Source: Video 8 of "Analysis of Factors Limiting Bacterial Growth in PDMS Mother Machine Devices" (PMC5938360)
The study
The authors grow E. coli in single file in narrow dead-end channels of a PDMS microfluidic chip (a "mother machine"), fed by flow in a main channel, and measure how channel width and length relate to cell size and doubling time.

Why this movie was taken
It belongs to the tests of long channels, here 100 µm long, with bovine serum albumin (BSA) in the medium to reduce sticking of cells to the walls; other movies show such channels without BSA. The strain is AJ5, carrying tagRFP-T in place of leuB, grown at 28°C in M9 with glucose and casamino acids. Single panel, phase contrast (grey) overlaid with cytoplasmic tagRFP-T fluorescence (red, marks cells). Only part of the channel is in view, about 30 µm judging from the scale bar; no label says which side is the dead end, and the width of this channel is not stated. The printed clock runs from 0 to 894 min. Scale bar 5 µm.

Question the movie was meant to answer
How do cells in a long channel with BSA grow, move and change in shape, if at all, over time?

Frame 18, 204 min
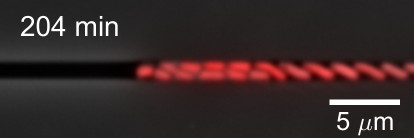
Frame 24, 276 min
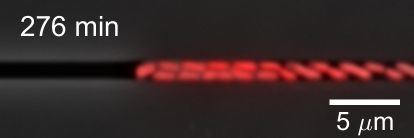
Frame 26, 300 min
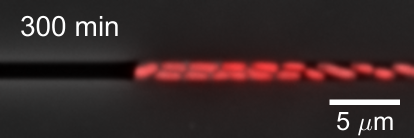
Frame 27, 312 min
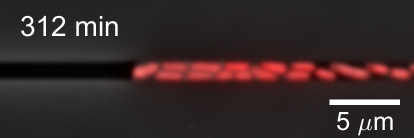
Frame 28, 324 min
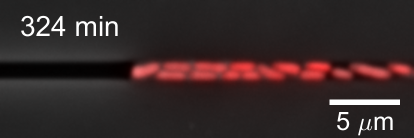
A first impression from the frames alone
Elongation nearly stops in side-by-side rows and restarts when the rows loosen, while the free-sided border cell keeps growing. Seen: between about 204 and 276 min, paired cells gain only a few per cent in length, while the border cell regrows after its division. After 276 min the paired cells elongate again as the column slides and gaps open. Cells that had already elongated still constrict and divide during the stall, so elongation and septation may be affected differently. Known: growth-induced pressure can slow growth in confined bacteria. Inference: this may be a reversible, packing-dependent growth brake. Blocked medium exchange between tightly packed cells fits equally well, and it is unclear whether faster growth or loosening came first.

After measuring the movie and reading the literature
Jammed bacteria slow down, then speed up together
In one clogged narrow channel the bacteria lengthened slowly, and after the column suddenly slid all five cells that could be followed well, including the one with a free side, lengthened faster; the source paper already plots this for the free-sided cell of this very channel and puts it down to mechanical pressure.

What could not be tested comes first. No force or medium exchange was measured, so the cause of the slow growth is inferred. The order of loosening and faster growth is lost within one 12-minute step. And only one channel has the two-row arrangement.

Bacteria in a dead-end channel must push their neighbours out to lengthen; if the column jams, the push becomes pressure. The first reader saw paired cells almost stop between 204 and 276 min while the free-sided border cell grew on, and proposed a brake that depends on packing.

I fitted each cell as a blurred capsule so that overlapping light is shared. The slow phase is real. Seven deeper cells lengthened at 0.03-0.12 per hour, against about 0.5 for a mother cell in the short-channel control. After the slide, 5 of 5 cells that could be followed well were faster, at 0.28-0.42 per hour; the gain runs from 1.3-fold to about 5-fold, and it holds at three assumed widths and shifted starting points. Four further cells could not be followed, and one was too noisy.

The contrast with the border cell is weaker than stated. Seven of its nine neighbours were slower, which favours the first reader. But its sister in the block was close to it (0.11-0.17 against 0.17-0.18 per hour) and the cell above was faster (0.20-0.21). The border cell itself was slow, and sped up 2.6-fold after the slide. The tilted cells, not in two rows, also slowed late, from 0.108 to 0.033-0.040 per hour, although they had been at 0.067 earlier, so that trend is not steady. Growth was already slow before the block was complete. Packing alone is therefore a poor account; a load shared along the column, unevenly, fits better.

The slide is abrupt: motion is least at 264-276 min and over six-fold higher in the next frame. In the other long channels, 4 of 4 showed jammed stretches with almost no strain and 3 of 4 a sudden release.

The paper already has the core. Supplementary Figure 5 is this channel; it plots the border cell slowing from about 180 min and speeding up when the 'blockage' is removed, the text repeats it, and Figure 5 shows six cells without BSA. Its width panel was not reproduced by my fit.

What is left is a possible gradient, three faster cells near the free end and seven slower ones deeper, in one channel with modest fits. Whether division is spared cannot be judged from two dividing cells. The finding is ordinary and in the source paper.

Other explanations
(1) Blocked medium exchange, relieved when gaps open: FOR, gaps and faster growth come together; AGAINST, the paper argues resumption within minutes and mechanical limits. The border cell, deepest in the channel, recovers too, which fits either. Not testable here (no dye). About 17%.
(2) Packing-specific brake: FOR, 7 of 9 neighbours slower than M; AGAINST, U1 in the block is faster than M at every width, L1 is close to it (0.11-0.17 against 0.17-0.18), M itself slows and recovers, and the tilted stretch also slows late. About 9%.
(3) Elastic rebound alone: may add to the 276-288 min step, but elongation goes on for 36 min more. About 2%.
(4) Measurement artefact: red peaks at 230 of 255, background steady at 38-40, contrast unchanged across widths; about 2% for the five-cell contrast, more for any single slow-phase rate.

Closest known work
PMC5938360 (source, opened: opening section, keyword passages, Figs 4, 5, Supp. Figs 4, 5) is the nearest: same channel, same border cell, same slowdown and recovery. Left as new: only rates for the nine neighbours, uneven and from one channel.
PMC4471898 (opened, keyword passages): E. coli squeezed in a device; the abstract says elongation rate is not significantly altered, and Z-rings still constrict. Same: division under load. Differs: imposed flattening, no slowdown.
PMC13170230 (opened, but no passage returned; title only used): deformation inhibits growth of S. aureus in submicrometre channels; other species.
PMC11809470 (abstract only): growth-induced pressure inhibits growth and division in confined yeast.
PMC10667634 (abstract only): pressure-dependent growth in P. putida colonies.
PMC6411370 (abstract only): E. coli colony expansion limited by mechanical forces.
Tuson et al. 2012, only as cited in the source: opposing force lowers E. coli elongation about linearly.

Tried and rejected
First crop missed the upper row, redone in a check. Free per-cell width hit its bound for the border cell; width was then fixed and varied. Window flow fails after the slide (shifts reach the limit), so post-release rates are single-cell fits only; its near-zero values after release in Videos 4-7 are not used. My earlier statements that the border cell is no different from the block, and that all cells in view speed up two- to four-fold, were too wide and are narrowed. Septation spared while elongation stops: cannot be judged; of two dividing cells, L3 constricts by 264-276 min but was elongating at 0.11-0.12/h, and U5, bent, fits badly. Which came first, loosening or growth: unresolved at 12 min.

